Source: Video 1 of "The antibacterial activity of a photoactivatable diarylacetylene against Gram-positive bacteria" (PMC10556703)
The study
The authors test Compound 2, a small fluorescent diarylacetylene designed as a light-activated photosensitiser, on Gram-positive and Gram-negative bacteria, with and without light activation, and examine growth, viability and membrane integrity.

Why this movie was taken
It is the real-time membrane integrity (BacLight) assay for one of the four species, Staphylococcus epidermidis. Log-phase cells were incubated with 2 µM Compound 2 for 30 min, resuspended with two DNA dyes, placed on an agarose pad and imaged by confocal microscopy (63× lens). SYTO 9 (yellow) crosses intact membranes and stains DNA; propidium iodide, PI (magenta), enters only cells whose membrane is severely compromised, and can displace SYTO 9 from DNA. Compound 2 was activated on the microscope with a 405 nm laser at 30% power for 1 min. Single panel, both dyes overlaid. Images every 6 s for 10 min (100 frames); no clock is printed, and it is not stated whether the first frame is before, during or after the laser exposure. Scale bar 3 µm.

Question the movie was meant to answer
Does the membrane integrity of individual S. epidermidis cells, as reported by the two dyes, change over time in the light-activation assay, and if so, when and in which cells?

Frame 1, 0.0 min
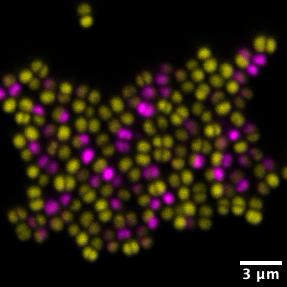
These *Staphylococcus epidermidis* cells form a clustered sheet of cocci, each a little under 1 µm across. Each has one cytoplasmic membrane beneath a thick, porous peptidoglycan wall, so that membrane is the barrier that keeps PI away from the DNA. Staphylococci divide across successive perpendicular planes and daughters tend to stay attached. The doublets with a dark cleft between their halves and the groups of four fit recent division in a log-phase culture.

The experiment asks whether light-activated Compound 2 breaks this barrier. Photosensitisers generally act through reactive oxygen species that oxidise lipids and proteins; the movie reports only the resulting permeability, since neither the compound nor the oxidants are displayed.

Most cells now carry SYTO 9 with little PI, so their membranes still exclude PI. A substantial minority, perhaps a quarter, are already PI-dominated, and some show both signals, which suggests partial PI entry or incomplete displacement of SYTO 9, although overlap between neighbouring cells could also mix them. Compromised cells are scattered among intact ones, sometimes touching them, so vulnerability differs from cell to cell. Because the laser timing is unknown, this could be death before illumination, toxicity in the dark, handling damage or early photodamage. The useful test is whether currently intact cells convert.

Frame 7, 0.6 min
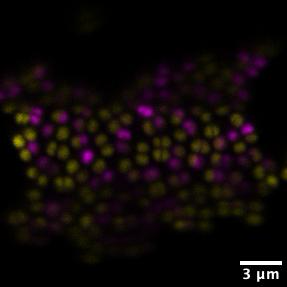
Individual cocci lose their membrane barrier gradually over the first half minute, and then several appear to fail almost at once. Up to 0.5 min, cells with weak or mixed staining gain PI steadily: one in the upper-right group beside an intact neighbour, one at the right edge, and one near the centre. Another central cell, first mostly SYTO 9-stained, becomes PI-dominated, as expected if PI crosses a leaking membrane and displaces or quenches SYTO 9 on the DNA. SYTO 9 also fades by about a quarter in cells that gain no PI, so PI gain is the safer sign of leakage.

At 0.6 min focus is lost except in a central band. Within that band about six cocci that were mainly SYTO 9-stained at 0.5 min are now PI-dominated, while most of their neighbours, including the central group of four, still exclude PI. No earlier pair of frames shows more than one such jump there. A step this abrupt suggests near-simultaneous rupture, or an unmarked pause in recording, perhaps for the laser exposure; the movie cannot tell which. Outside the band the blur hides what happened.

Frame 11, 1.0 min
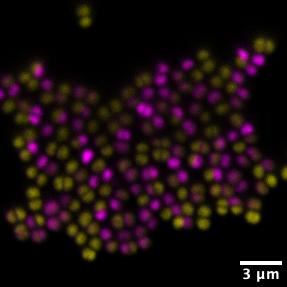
A burst of membrane failure across the whole sheet is revealed as focus partly returns. PI-dominated cells have risen from about a third at 0.5 min to nearly half, and about twenty of the new ones had been clearly SYTO 9-stained half a minute before. They include one half of a doublet at the upper-left tip, a coccus left of the lower centre and one half of a doublet on the lower edge. The central cells that turned PI-dominated at 0.6 min remain so, which supports real failure rather than a focus effect. Most attached neighbours of the failed cells keep SYTO 9, so failure is widespread but still cell by cell.

The central group of four splits: its upper pair loses more than half its SYTO 9 while PI only begins to appear, and its lower pair stays SYTO 9-stained. The upper sheet's SYTO 9 is still dim from defocus, so weaker shifts there are unsure.

Cells rich in PI keep their round outlines, so the membrane can fail without visible lysis, probably because the peptidoglycan wall holds their shape. The detached pair still excludes PI. Light activation could explain such a burst, but the laser timing is not recorded.

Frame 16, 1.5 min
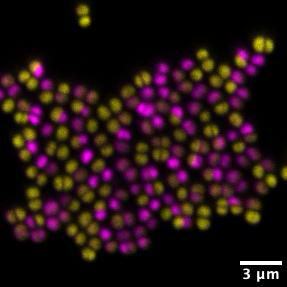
The burst has passed, and PI now loads gradually into cells that were already compromised, while most cells with clear SYTO 9 staining keep their barrier. About ten more cocci become PI-dominated between 1.1 and 1.5 min, nearly all of them mixed beforehand, near the centre and along the lower edge. A change over tens of seconds, rather than within one frame, fits PI seeping through a limited breach and progressively outcompeting or quenching SYTO 9 on the DNA, although the oxidation behind it is not visible. One coccus right of centre is a fresh onset: it still excludes PI at about 1.3 min and is mixed by 1.5 min, losing SYTO 9 as PI rises.

In the group of four, both upper cells gain PI, one more than its partner, and the lower pair still excludes it. The detached pair and many edge doublets also remain mainly SYTO 9-stained, so proximity alone does not spread the damage.

The upper sheet's SYTO 9 signal returns by 1.1 min as focus is completed, revealing intact cells rather than recovery. The dimming at 1.2 min also reverses, so it marks no event.

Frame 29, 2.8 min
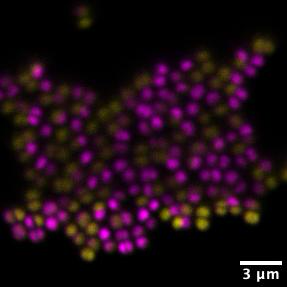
Membrane failure is now reaching cocci that excluded PI earlier, while cells already leaking move closer to full conversion. In the detached pair, the upper cell's PI begins to rise at about 1.5 min and climbs steadily, so that it is clearly mixed by 2.2 min, while its partner stays SYTO 9-stained. This is a clear case of onset, because no neighbours overlap it, and it shows that cells in the same surroundings, and probably sisters, can fail at different times.

The coccus right of centre that turned mixed at 1.5 min is PI-dominated within about twenty seconds, whereas mixed cells in the upper centre, at the right side and along the lower edge take a minute or more. PI entry therefore differs in speed between cells. In the central group of four, the upper pair becomes PI-dominated, though dim, while the lower pair shows no clear gain. A few SYTO 9-rich cells along the lower edge also begin to show PI.

The slow dimming of both dyes to 2.8 min, with only the lower edge bright in that frame, fits focus drift corrected part-way through the scan rather than mass dye displacement. Without laser timing or a dark control here, light-driven damage remains an inference.

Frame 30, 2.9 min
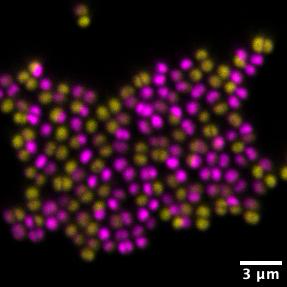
No new wave of membrane failure occurs in these six seconds. Cells across the upper and central sheet regain both SYTO 9 and PI signal together, while the lower-edge doublets, already bright at 2.8 min, change little. Dye exchange would raise PI at SYTO 9's expense, so this joint recovery is focus: the correction came part-way through the previous scan, after the upper sheet had been recorded.

The sharper view gives a better census. Slightly more than half the cocci are PI-dominated, while more than a third, including doublets with a visible division cleft, still hold SYTO 9 with little PI, so their barrier has survived so far. In the detached pair, the upper cell keeps its PI beside a SYTO 9-stained partner, and the central group of four keeps its split between a dim, PI-dominated upper pair and a PI-excluding lower pair. These differences persist through refocusing, so they probably reflect real differences in permeability. A smaller group of cells remains mixed, consistent with slow, incomplete PI entry.

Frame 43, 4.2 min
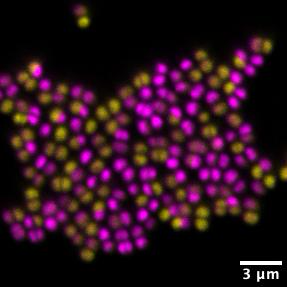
The sheet is now in a slow phase: a few more cocci lose their barrier, partly leaking ones load more PI, and most SYTO 9-stained cells hold. The clearest new failure is in the doublet at the upper-right tip. Its inner cell excluded PI until about 3.6 min, is mixed by 3.9 min and PI-dominated by 4.2 min, having lost about half its SYTO 9, while its attached partner stays SYTO 9-stained. Like the detached pair, these two probably already have separate membranes across a finished septum, so one can leak without the other.

Right of centre, a mixed doublet becomes more evenly PI-rich, and the coccus below it loses much of its SYTO 9-rich side. The upper cell of the detached pair also gains PI, more than two minutes after its onset, so entry there is slow and the breach probably limited. The central four keep their split.

Failure starting this late suggests accumulating damage or delayed collapse, but dark toxicity remains possible. The dimming around 3.1–3.6 min reverses, so it was focus.

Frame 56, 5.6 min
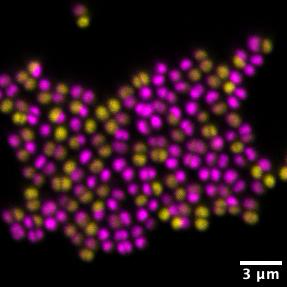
Membrane failure continues cell by cell, but the rate of PI loading differs widely between cocci. At the left edge, one coccus that excluded PI until about 4.0 min begins to take it up at 4.1–4.2 min, is PI-dominated by about 4.7 min and has lost most of its SYTO 9 by 5.2 min, while the mostly SYTO 9-stained cells touching it change little. The inner cell of the upper-right doublet followed nearly the same course and is now strongly PI-stained beside its SYTO 9-stained partner. Conversion in under a minute suggests a larger breach than in the detached pair's upper cell, which has less than half as much PI some four minutes after onset. Slow, limited leakage is therefore not the only course.

A coccus left of centre takes a middle course: it gains PI from about 4.6 min and is PI-dominated by about 5.3 min. Mixed cells right of centre also load more PI. Most other SYTO 9-rich cells hold.

Such late, uneven failure probably reflects different damage loads or repair capacity, though the dyes cannot show either.

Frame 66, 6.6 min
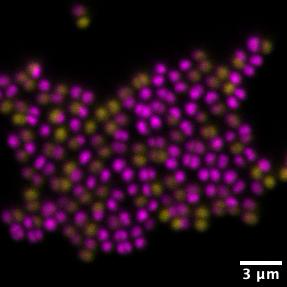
The sheet is in a slow phase: already leaking cocci continue to load PI, and no wave of new failure is visible. Left of centre, two mixed cells drift from SYTO 9-rich toward PI between 5.6 and 6.4 min, and one half of a cleft doublet near the left side takes on a slight PI tinge that its attached partner lacks. These small shifts fit slow entry through limited breaches. The doublet is only a candidate for new onset.

Most SYTO 9-rich cells still exclude PI, including the lower cell of the detached pair and several lower-edge doublets, so some membranes have withstood the treatment so far.

Between 6.4 and 6.6 min, SYTO 9 drops across the sheet, even in cells that gain no PI, while PI falls less. Displacement should be matched by PI gain, so this is probably focus shifting unequally between the dyes. It makes mixed cells look more compromised, and the stronger PI hue of the detached pair's upper cell needs a refocused frame.

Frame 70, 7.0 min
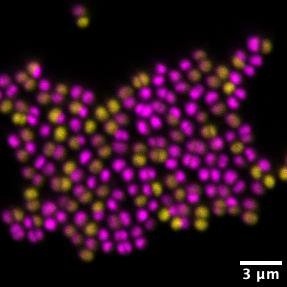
No new membrane failure is evident. SYTO 9 stays weak until 6.8 min, then returns across the sheet by 7.0 min while PI-dominated cells stay PI-dominated. Membrane repair or PI release should lower PI in individual cells rather than restore SYTO 9 everywhere within seconds, so the earlier drop was mainly focus, as suspected.

The refocused cells settle two open points. The upper cell of the detached pair is still PI-rich beside its SYTO 9-stained partner, so its PI loading was real and has continued slowly since about 1.5 min. A cleft doublet left of centre keeps one PI-tinged half and one SYTO 9-rich half, fitting separate membranes that leak unequally.

In the central four, the upper pair remains PI-dominated and the lower pair keeps strong SYTO 9, though one of its cells has a faint PI tinge that needs confirming. Many other cocci keep strong SYTO 9, while mixed cells remain intermediate, probably because their breaches admit PI slowly.

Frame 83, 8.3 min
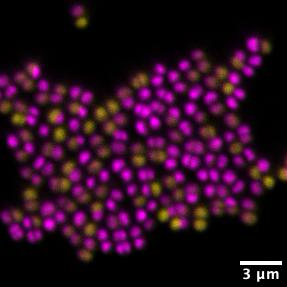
The sheet remains in its slow phase, with no clear new membrane failure. Cells with strong SYTO 9 brighten together to about 7.7 min, then dim by 8.3 min, while most PI-dominated neighbours change much less. Dye displacement would not reverse like this, and photobleaching would not brighten cells, so unequal focus between the dyes explains most of the hue shift. Leakage has not stopped, however: more than a third of partly leaking cells still gain a little PI, while the brightest PI-stained cells fade slightly, so a general brightening cannot account for it.

At 7.7 min, when SYTO 9 is strongest, one cell of the central four's lower pair still carries the faint PI tinge its attached partner lacks. This supports the leak suspected at 7.0 min, probably through a small breach. A mixed coccus on the upper edge also looks PI-richer by 8.3 min, but needs refocusing.

The detached pair remains split, and lower-edge doublets right of centre still mostly exclude PI. Some barriers have thus held for more than eight minutes, although PI exclusion does not show that these cells are undamaged or can still grow.

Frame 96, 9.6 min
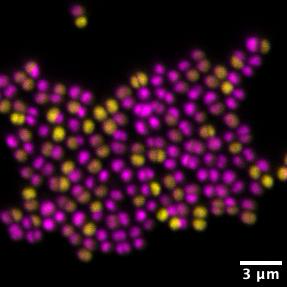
The sheet ends in its slow phase: no coccus shows an abrupt new loss of its barrier. SYTO 9 is weakest near 8.3–8.5 min, then recovers across intact and mixed cells by 9.2 min, while the brightest PI-stained cells dim slightly. Membrane resealing would be unlikely to occur in so many separate cells together, so focus again explains most of the swing. Part of the earlier change was real: after refocusing, upper-edge mixed cells, including the coccus seen at 8.3 min, still hold more PI and less SYTO 9 than at 6 min, so slow leakage continues.

In the sharper view, one cell of the central four's lower pair keeps its PI tinge beside a SYTO 9-rich partner, strengthening the case for a small breach. The detached pair remains split.

Over the movie, PI-dominated cells rose from about a quarter to nearly two-thirds. Failures were scattered, with one large burst between 0.5 and 1.1 min and individual onsets up to about 5 min. Cells kept their round outlines, so permeabilisation did not require visible lysis. The slowdown probably reflects exhaustion of the most vulnerable cells or declining oxidative damage; without laser timing or a dark control, this movie cannot assign the cause.

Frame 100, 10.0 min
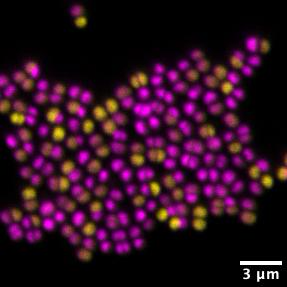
No coccus visibly loses its barrier in these last 24 seconds. The PI-dominated, mixed and SYTO 9-rich cells all keep their states, and the slight SYTO 9 dimming by 10.0 min is within the earlier focus swings.

The mixed cells are the informative ones. The PI-tinged cell in the lower pair of the central four still has its SYTO 9-rich partner, and the upper cell of the detached pair still keeps some SYTO 9 more than eight minutes after PI first appeared. A wide-open membrane should let PI dominate much sooner, as it did within a minute in the left-edge coccus. Because PI in these two cells has kept creeping up since 6 min, they probably have small breaches that stay open rather than ones that resealed, leaving the two dyes to share the DNA.

The detached pair's lower cell and a lower-edge doublet right of centre still mainly exclude PI at the end, whereas other doublets further along that edge are now mixed. Ten minutes of exclusion shows that a barrier held, but not that the cell can still grow.

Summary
Each *S. epidermidis* coccus keeps PI from its DNA with a single membrane inside a porous wall. When that membrane fails, PI enters and can displace or quench SYTO 9. Light-activated Compound 2 is expected to injure membranes, probably through oxidation, but only permeability is visible here.

At 0.0 min about a quarter of the cells were PI-dominated. Mixed cells gained PI slowly until 0.5 min. Then, between 0.5 and 1.1 min and across a loss of focus, about thirty of some 190 cells became PI-dominated, about twenty of them from clear SYTO 9 staining; several changed within one frame interval. This was the main event. Slower, scattered failures followed: the detached pair's upper cell from about 1.5 min, the upper-right doublet's inner cell from about 3.7 min, and a left-edge coccus from about 4.1 min.

After about 6 min abrupt conversions were rare, but most partly leaking cells kept gaining PI. By 10.0 min nearly two-thirds were PI-dominated, about a fifth mixed and about one in seven still excluded PI. Outlines stayed round, without visible lysis.

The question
Yes, individual membranes became permeable over time, in one burst between 0.5 and 1.1 min and then in a slow tail. About half of the cells that began SYTO 9-rich ended PI-dominated. Failures were scattered and often split attached partners; a lower-edge pair right of centre and the detached pair's lower cell still mainly held SYTO 9 at 10.0 min. Focus swings blur weak shifts, but SYTO 9 in surviving cells ended no dimmer than it began, so bleaching does not explain the conversions.

The burst and the focus loss arrive together, which would fit a pause for the laser, but this is a guess. Without laser timing, a dark control or an untreated control, light activation cannot be assigned as the cause. Other work is mixed on 405 nm light alone: little PI uptake in *S. carnosus* (PMC8005082), but membrane damage in *S. aureus* (PMC5068139).

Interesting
1. Many cells fail within one short window, then load PI at very different rates. In *S. aureus* treated with another photosensitiser, PI entry also began within a narrow window and cells differed mainly in how long loading took (PMC13628624). The burst is clear, its trigger is not. The same recording with logged laser times, beside light without compound and compound without light, would test it.

2. Attached partners sometimes fail close together (the upper pair of the central four) and sometimes separately (the detached pair, the upper-right doublet). Septum closure could decide whether they share one membrane. The patterns are clear, the explanation is a guess. A membrane or wall dye with PI, scored by septal stage, would test it.

3. Many cells stay mixed for minutes, while the left-edge coccus converted within one. The two dyes can share DNA until PI saturates it (PMC6474257), so mixed staining fits a small breach, and continuing PI gain argues against resealing in most of these cells. Separate-channel traces with fixed focus, plus a second impermeant dye added later, would measure the breach.

4. A minority exclude PI beside failed neighbours. They may take up less compound, resist oxidation better, or be damaged without leaking. Their persistence is clear, their viability unknown, and PI staining itself can understate viability in attached *S. epidermidis* (PMC6482146). Imaging compound uptake and an oxidant reporter, then following regrowth of the same cells, would separate these possibilities.

